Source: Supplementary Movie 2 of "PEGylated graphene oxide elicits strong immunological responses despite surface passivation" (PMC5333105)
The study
The authors expose cultured mouse macrophages to nano-graphene oxide sheets (single layer, about 200 nm wide), either bare (nGO) or coated with polyethylene glycol (nGO-PEG), and test how the coating affects the cells' response, using cell imaging, cytokine measurements, gene expression and molecular simulations.

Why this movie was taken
It is the nGO-PEG-treated half of a pair used for tracking cell trajectories; Movie 1 shows cells without nGO-PEG. The cells are most likely peritoneal macrophages from C57BL/6 mice (the J774A.1 macrophage line is also listed in the methods). Single panel, grey-scale transmitted light (bright field mode), filmed in a microscope incubator; no fluorescent marker, so nGO-PEG is not separately labelled. The dose and the time of addition are not stated for this movie. The red clock at top right runs from 0 to about 44 min 42 s; with about 89 distinct frames, this suggests roughly 30 s per frame. Scale bar 4 µm.

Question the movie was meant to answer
How do macrophages behave over time, in position and shape, when nGO-PEG is present?

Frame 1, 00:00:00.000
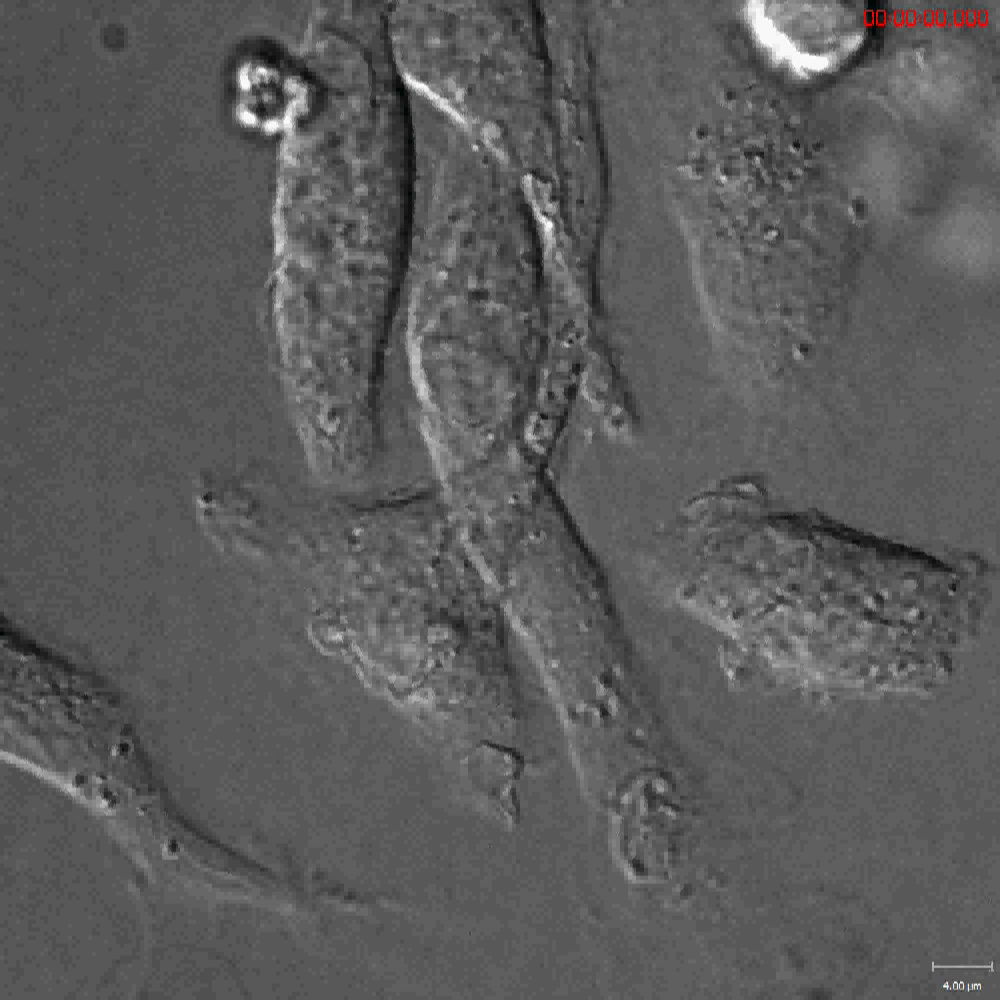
These are most likely mouse peritoneal macrophages, phagocytes that grip the substrate through integrins and explore by polymerising actin into lamellipodia and ruffles, while myosin contraction pulls in the rear. The same actin machinery drives macropinocytosis and phagocytosis, so a material that binds the membrane or alters integrin signalling could change shape, migration and uptake together. The experiment asks whether nGO-PEG does this. The sheets, about 200 nm wide and unlabelled, cannot be identified here, so the cells' behaviour is the readout.

The cells are already attached, spread and mostly polarised. Several are drawn into spindles roughly 7-9 µm wide and packed side by side, with their thick bodies giving strong refractive edges; one at the margin tapers into a long, thin process, probably an adhesive tail. A flatter, granule-rich cell lies beside a bright rounded one. Folded membrane at the tip of the lower spindle-shaped cell and along the edges of the broader cells suggests active ruffling, though a single frame cannot prove it. Small vesicles or granules dot the cytoplasm, as expected of endocytic cells, but their contents are unknown. A knobbly, highly refractile body touches one spindle; it could be a blebbing cell fragment or an aggregate. Exposure time is unstated, so this is not necessarily an untreated baseline.

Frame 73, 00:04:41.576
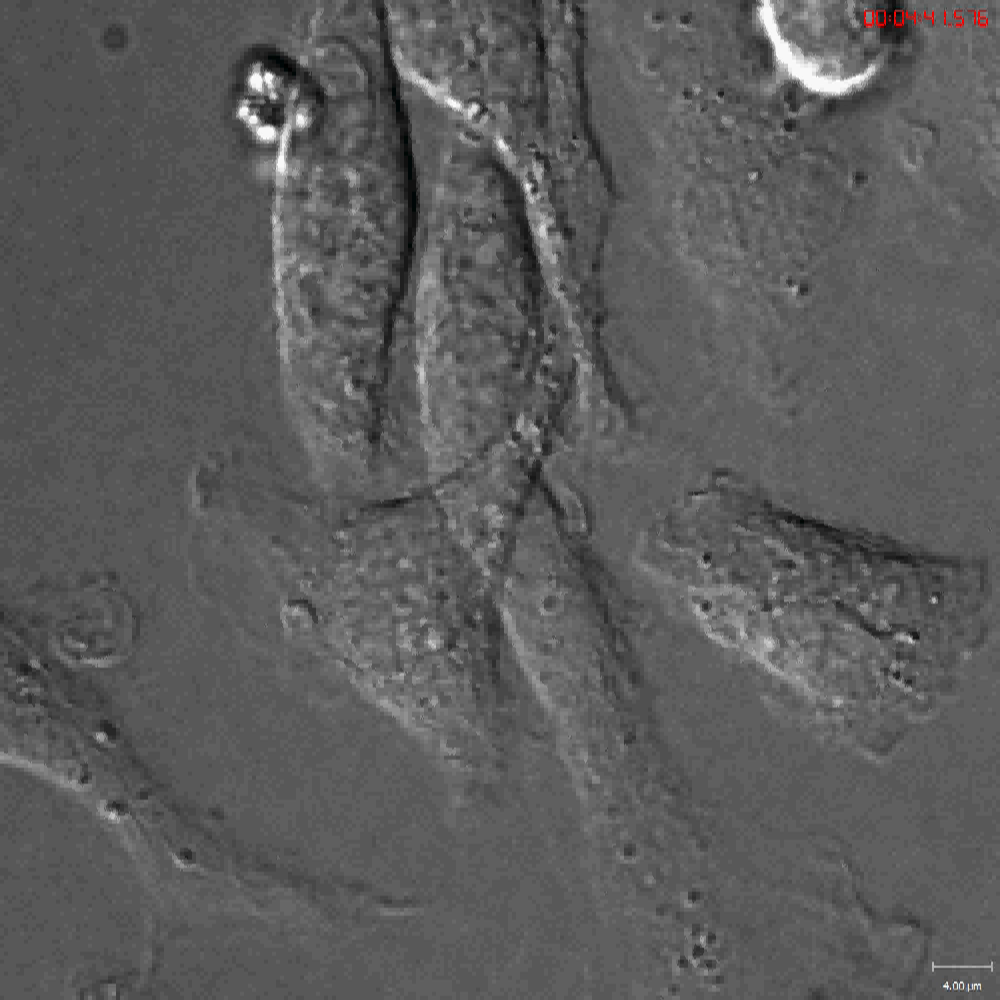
The macrophages are remodelling their edges while their bodies stay almost in place, so this interval shows exploration more than migration. The ruffling suspected earlier is now confirmed. The fold at the lower spindle-shaped cell's tip collapses early, and granules then gather several micrometres farther out as the tip flattens and extends, with a faint membrane edge beyond it. Branched actin, nucleated by Arp2/3 downstream of Rac, probably drives this. Ruffle collapse followed by vesicles would fit macropinocytosis, but no fold is seen sealing, so these may be existing granules carried forward.

The oval cell next to that spindle swaps its ragged border for a smoother flat lamella, and the lobed cell opens its narrow side projection into a thin sheet. Curled folds also rise beside the tapered cell and near the spindle crossing. The tapered process does not retract, suggesting firm adhesion. Without the untreated movie, none of this can be credited to nGO-PEG.

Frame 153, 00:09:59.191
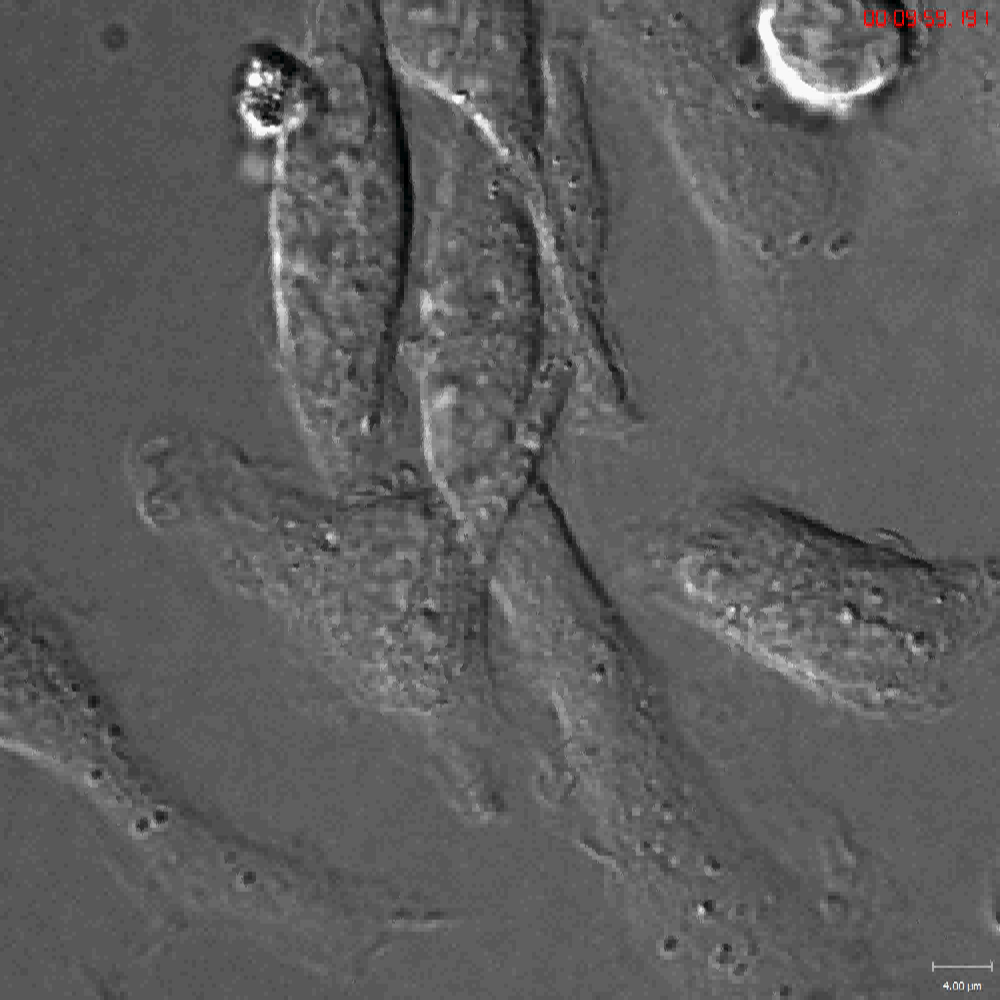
The macrophages are now protruding and retracting independently of one another, so no shared direction has emerged. The lobed cell turns its thin side sheet into a lasting advance: ruffles curl up repeatedly at the tip, and the projection then thickens into a blunt lobe about 4 µm farther out, near 0.8 µm/min. Actin assembly probably pushes the tip while new integrin adhesions hold the gain. The same cell also extends a second narrow process, alongside the lower spindle-shaped cell, so it has not settled on one front.

The oval neighbour does the reverse. Its flat lamella withdraws and its body becomes more compact and strongly contoured, probably as adhesions release and myosin pulls the edge in. The earlier spreading was therefore temporary. The flat granular cell beside the bright rounded one also gathers its edge inward, leaving an oval outline, probably its nucleus, bordered by a few dark granules.

Brief folds also rise where the lobed cell meets a spindle, perhaps through contact or macropinocytic ruffling; no uptake is resolved. The packed spindle bodies and the tapered process hold their positions, suggesting firm anchorage. The role of nGO-PEG remains undetermined.

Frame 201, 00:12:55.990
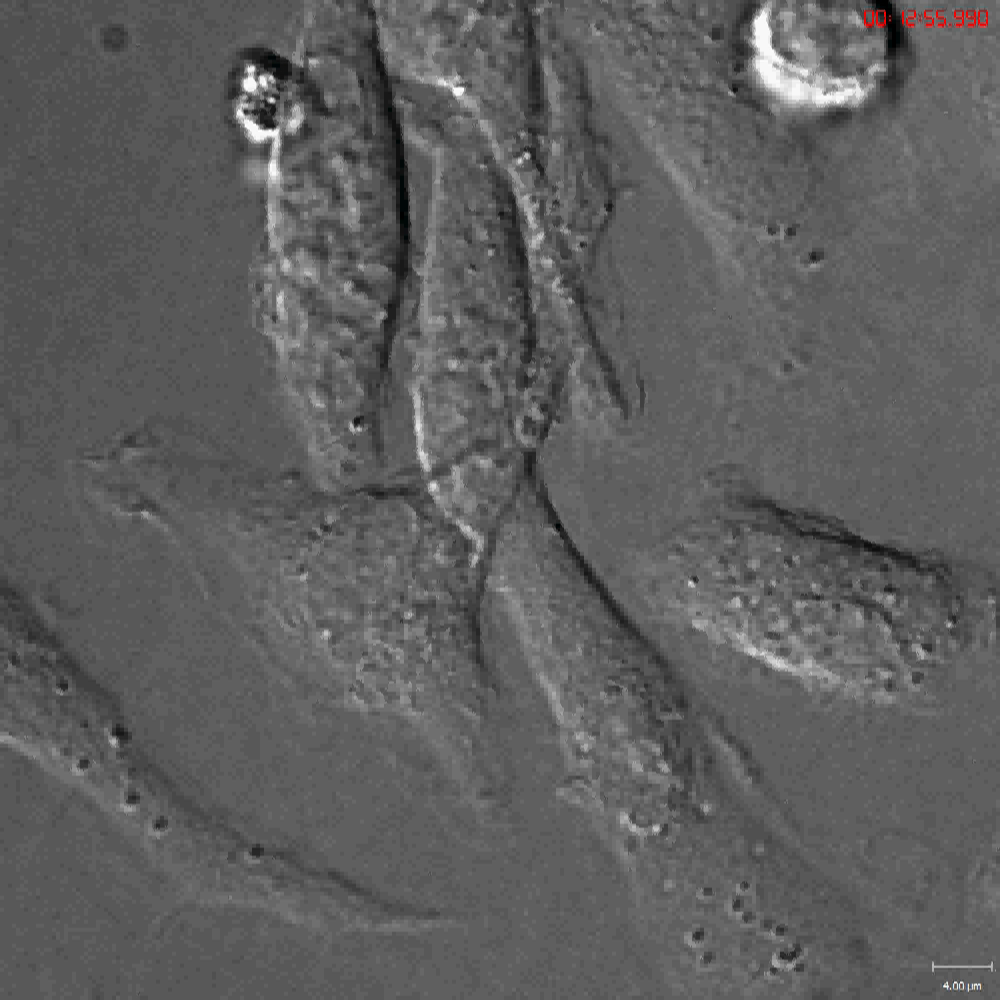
Ruffling now spreads to several macrophages, and some of the folds curl into open loops, the geometry expected of macropinocytic cups. One loop crosses the lobed cell's upper surface and is gone within about a minute. Others then rise along both flanks of the lower spindle-shaped cell and subside, after which refractile vesicles gather just inside the flank where one stood. Actin-driven cup closure could deliver such vesicles, but no closure is resolved, so existing granules may simply have moved there.

The lobed cell keeps its chosen direction. Its blunt lobe flattens into a thin, pointed sheet about 3 µm farther out, roughly 1 µm/min, so Arp2/3-driven assembly probably still outpaces retraction there. Its opposite process thins but stays in place, leaving the cell stretched more than displaced.

Along the slender cell beside the packed spindles, a small lateral point forms, while the spindle bodies and tapered process remain anchored. Macrophages macropinocytose constitutively (PMC4823870), so such ruffling does not show uptake of nGO-PEG.

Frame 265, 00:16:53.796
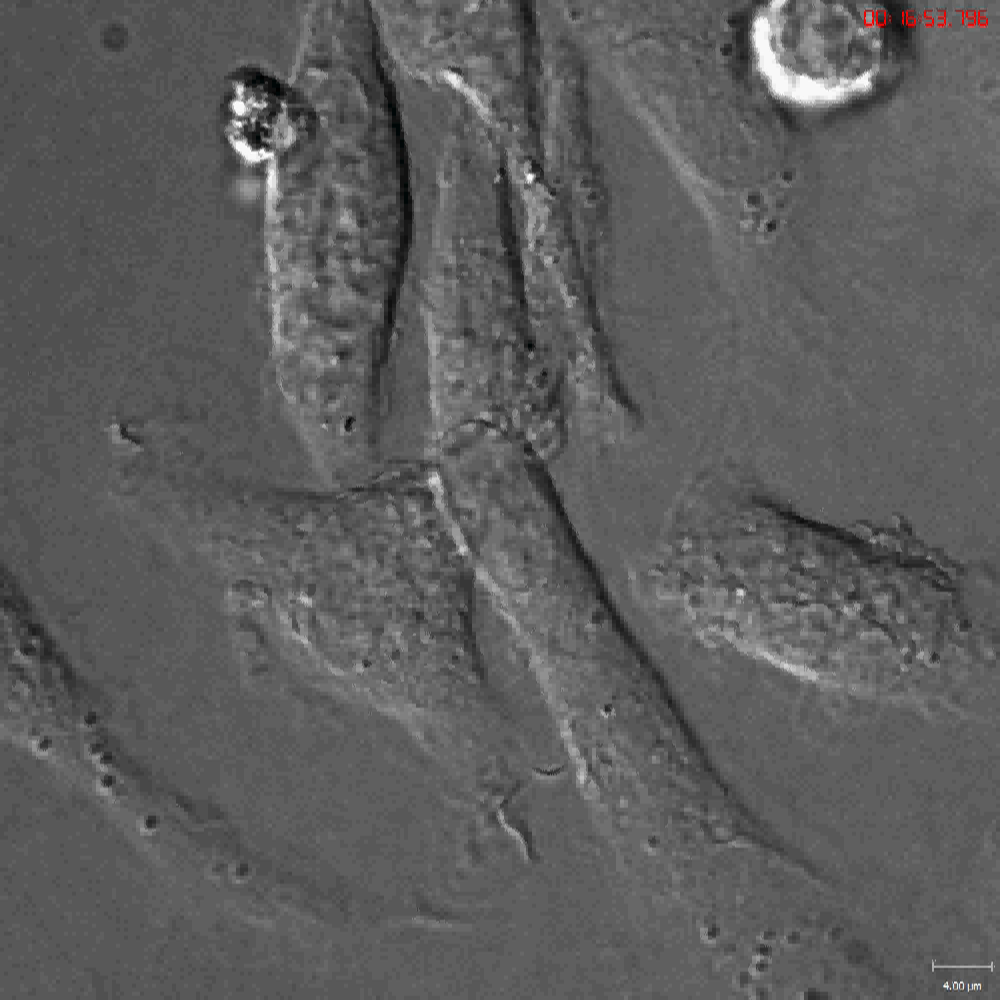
A thick cell body now appears to push through the junction into the lower spindle-shaped cell, while outer edges keep ruffling. Mostly in the second half of the interval, the middle packed spindle loses its wedge-shaped lower tip and looks slimmer and flatter. The lower cell's narrow, flat apex fills out into a blunt, arched end several micrometres wide, and the margins of the two run into one another. They may therefore be one long cell whose body is sliding through a neck; alternatively, one cell retracts while another spreads into its place. Transmitted light cannot settle which membrane lies on top. The packed group is in either case less fixed than I described earlier.

The lobed cell throws up tall folds at both processes, most lasting under a minute or so. One fold near its side process is followed by others farther along the flank, yet that tip ends about 2 µm back, so vigorous ruffling does not guarantee advance. The oval cell ruffles around its rim too, with little displacement. The outlined nucleus of the flat granular cell edges a couple of micrometres toward the field margin. Macropinocytosis remains possible, but no closing cup is resolved, and nothing here is attributable to nGO-PEG.

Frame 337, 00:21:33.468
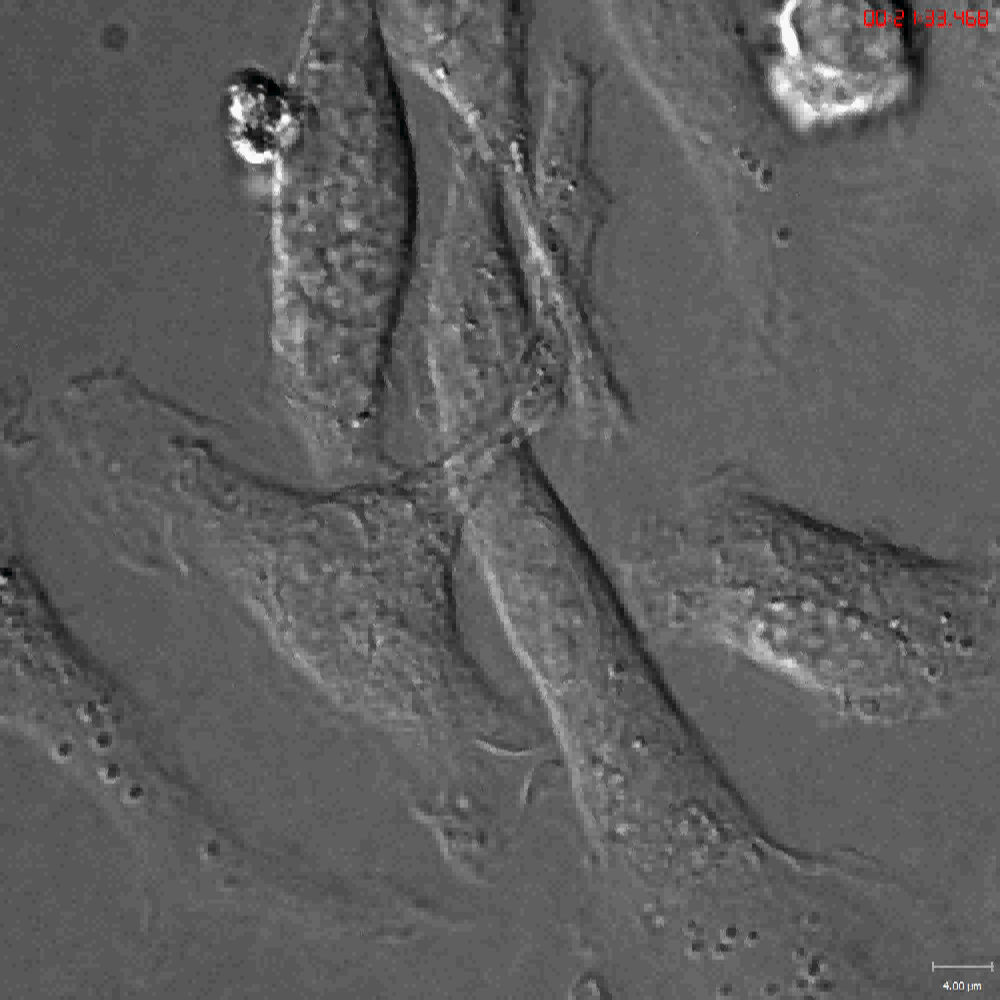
Two macrophages now move their mass apart. In the lower spindle-shaped cell, the arched outline leaves the junction and travels about 6 µm toward the far end, near 1.3 µm/min. It bounds a smooth, granule-poor region, so it is probably the edge of the nucleus being carried along with the cell body, drawn by traction from the front, pushed by contraction behind, or both. No such body lay here in the first quarter hour and the middle spindle keeps thinning, which favours one long cell.

The lobed macrophage commits most of its spreading to the process pointing away from the spindles. Its narrow, ruffled tip curls and folds, then flattens into a broad lamella about 5 µm farther out, near 1 µm/min, probably as adhesions turn ruffles into lasting ground. The process beside the lower spindle-shaped cell keeps folding without comparable gain, perhaps because the two fronts compete for membrane and actin. A granule-bearing strip of unclear ownership now crosses the spindle tips.

The lower spindle-shaped cell ruffles vigorously around its broad far end midway, then settles with a thin lateral sheet. The flat granular cell's nucleus moves on by several micrometres toward the field margin. The bright rounded cell loses its circular outline late on, possibly by blebbing or beginning to spread. None of this reveals nGO-PEG's contribution.

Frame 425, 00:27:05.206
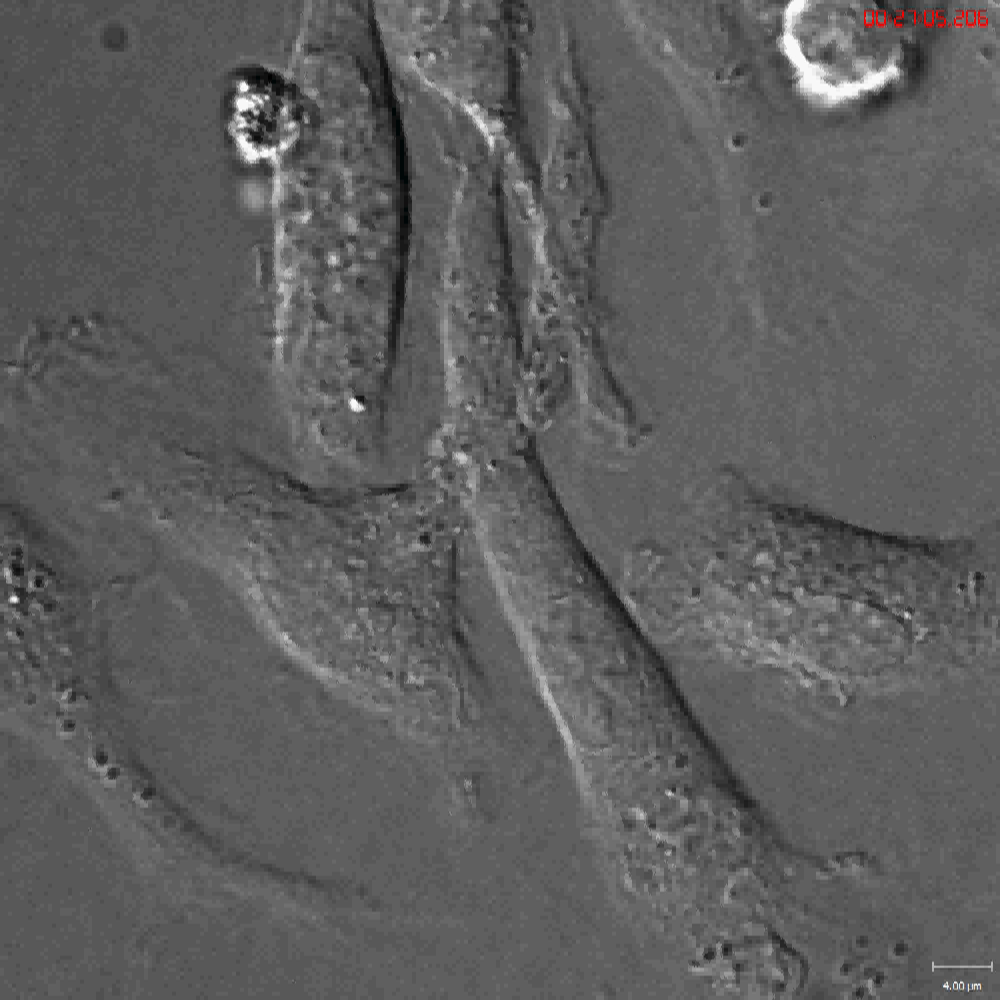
The lower spindle-shaped macrophage keeps translocating: the oval outline of its probable nucleus, about 10 µm long and now clearly seen, moves another 5 µm toward the far end, near 1 µm/min. This is cell-body migration, steadier than the ruffling around it. The same cell provides the best macropinocytosis candidate so far. A ring-like ruffle about 5-6 µm across rises on its upper surface just ahead of the nucleus, and within about a minute bright vesicles occupy the same place. Closure itself is unresolved, and the cargo, including any nGO-PEG, is invisible. Later folds form nearer its far end.

The lobed macrophage strengthens its polarity. Its lamella gains a few more micrometres and reaches the field margin, while the opposite process thins and pulls back roughly 3 µm, as expected if one actin front suppresses or outcompetes the other. A tall fold stands along the lamella's flank for at least a minute, then subsides. The granule-bearing strip over the spindle tips looks continuous with this cell's upper margin until late, so the cell probably owns it. The strip then breaks up, leaving a granular knot at its corner.

The flat granular cell's nucleus slides almost out of the field, leaving a thin sheet and stray granules. The bright rounded cell is circular again, so its earlier distortion was transient blebbing or ruffling rather than spreading.

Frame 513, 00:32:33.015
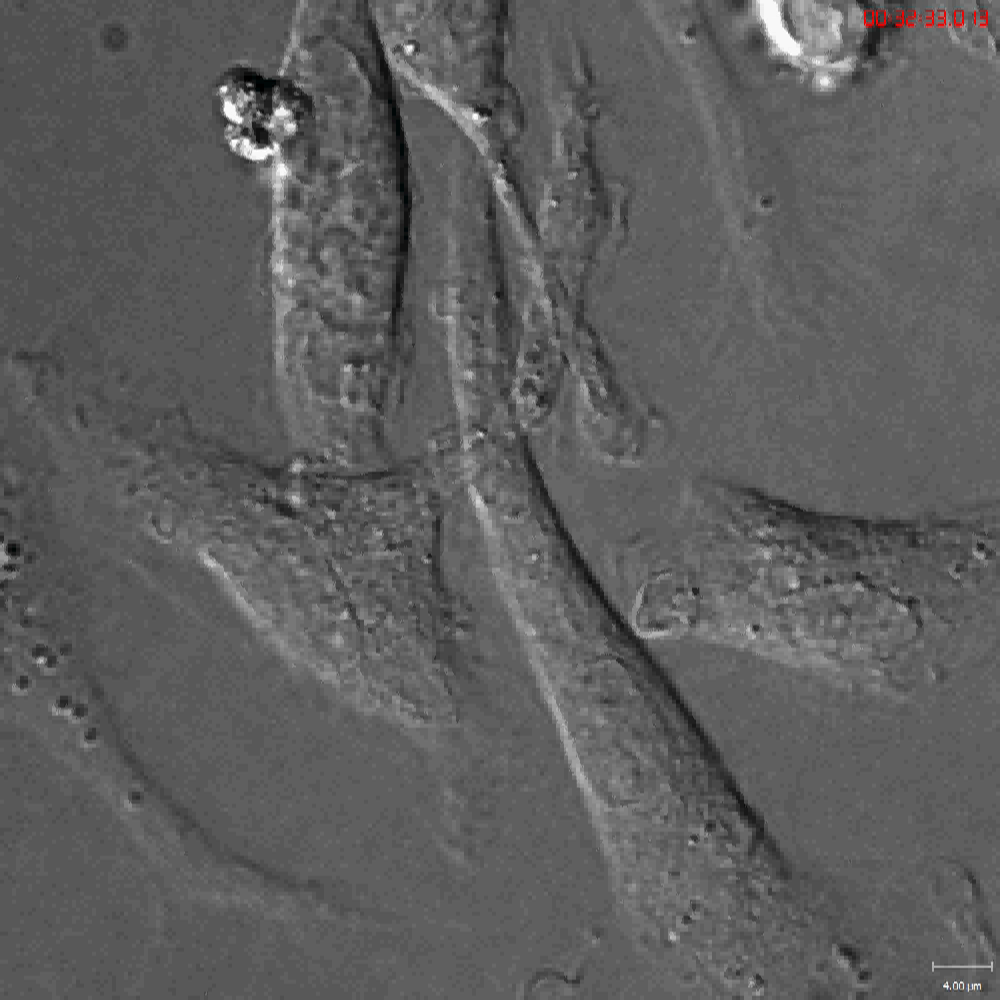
The lobed macrophage now folds its leading sheet upward instead of advancing it. A tall ruffle rises along the flank facing the spindle with the knobbly body, curls into loops and collapses within about two to three minutes, leaving a narrower sheet without clear outward gain. Actin probably still assembles there, but without adhesions to hold the new edge. Its opposite process shrinks to a faint thread, probably a retraction fibre still anchored at its tip.

At the junction, a thin edge from this cell again spans the spindle tips, so the contact I described as breaking up persisted or re-formed.

The lower spindle-shaped cell goes on travelling, its nucleus about 4 µm farther along (0.8 µm/min) as the part behind it slims toward the junction. It turns a broad fold into a compact ring about 4 µm across within roughly a minute, another good macropinocytic candidate; sealing and cargo remain unresolved. The tapered cell's body and granules draw back toward the field margin, so it is no longer simply anchored. The oval cell ruffles at shifting sites, ending with a loop at its tip but little displacement.

The knobbly body becomes distinctly lobed, which favours a blebbing cell or fragment over an inert aggregate.

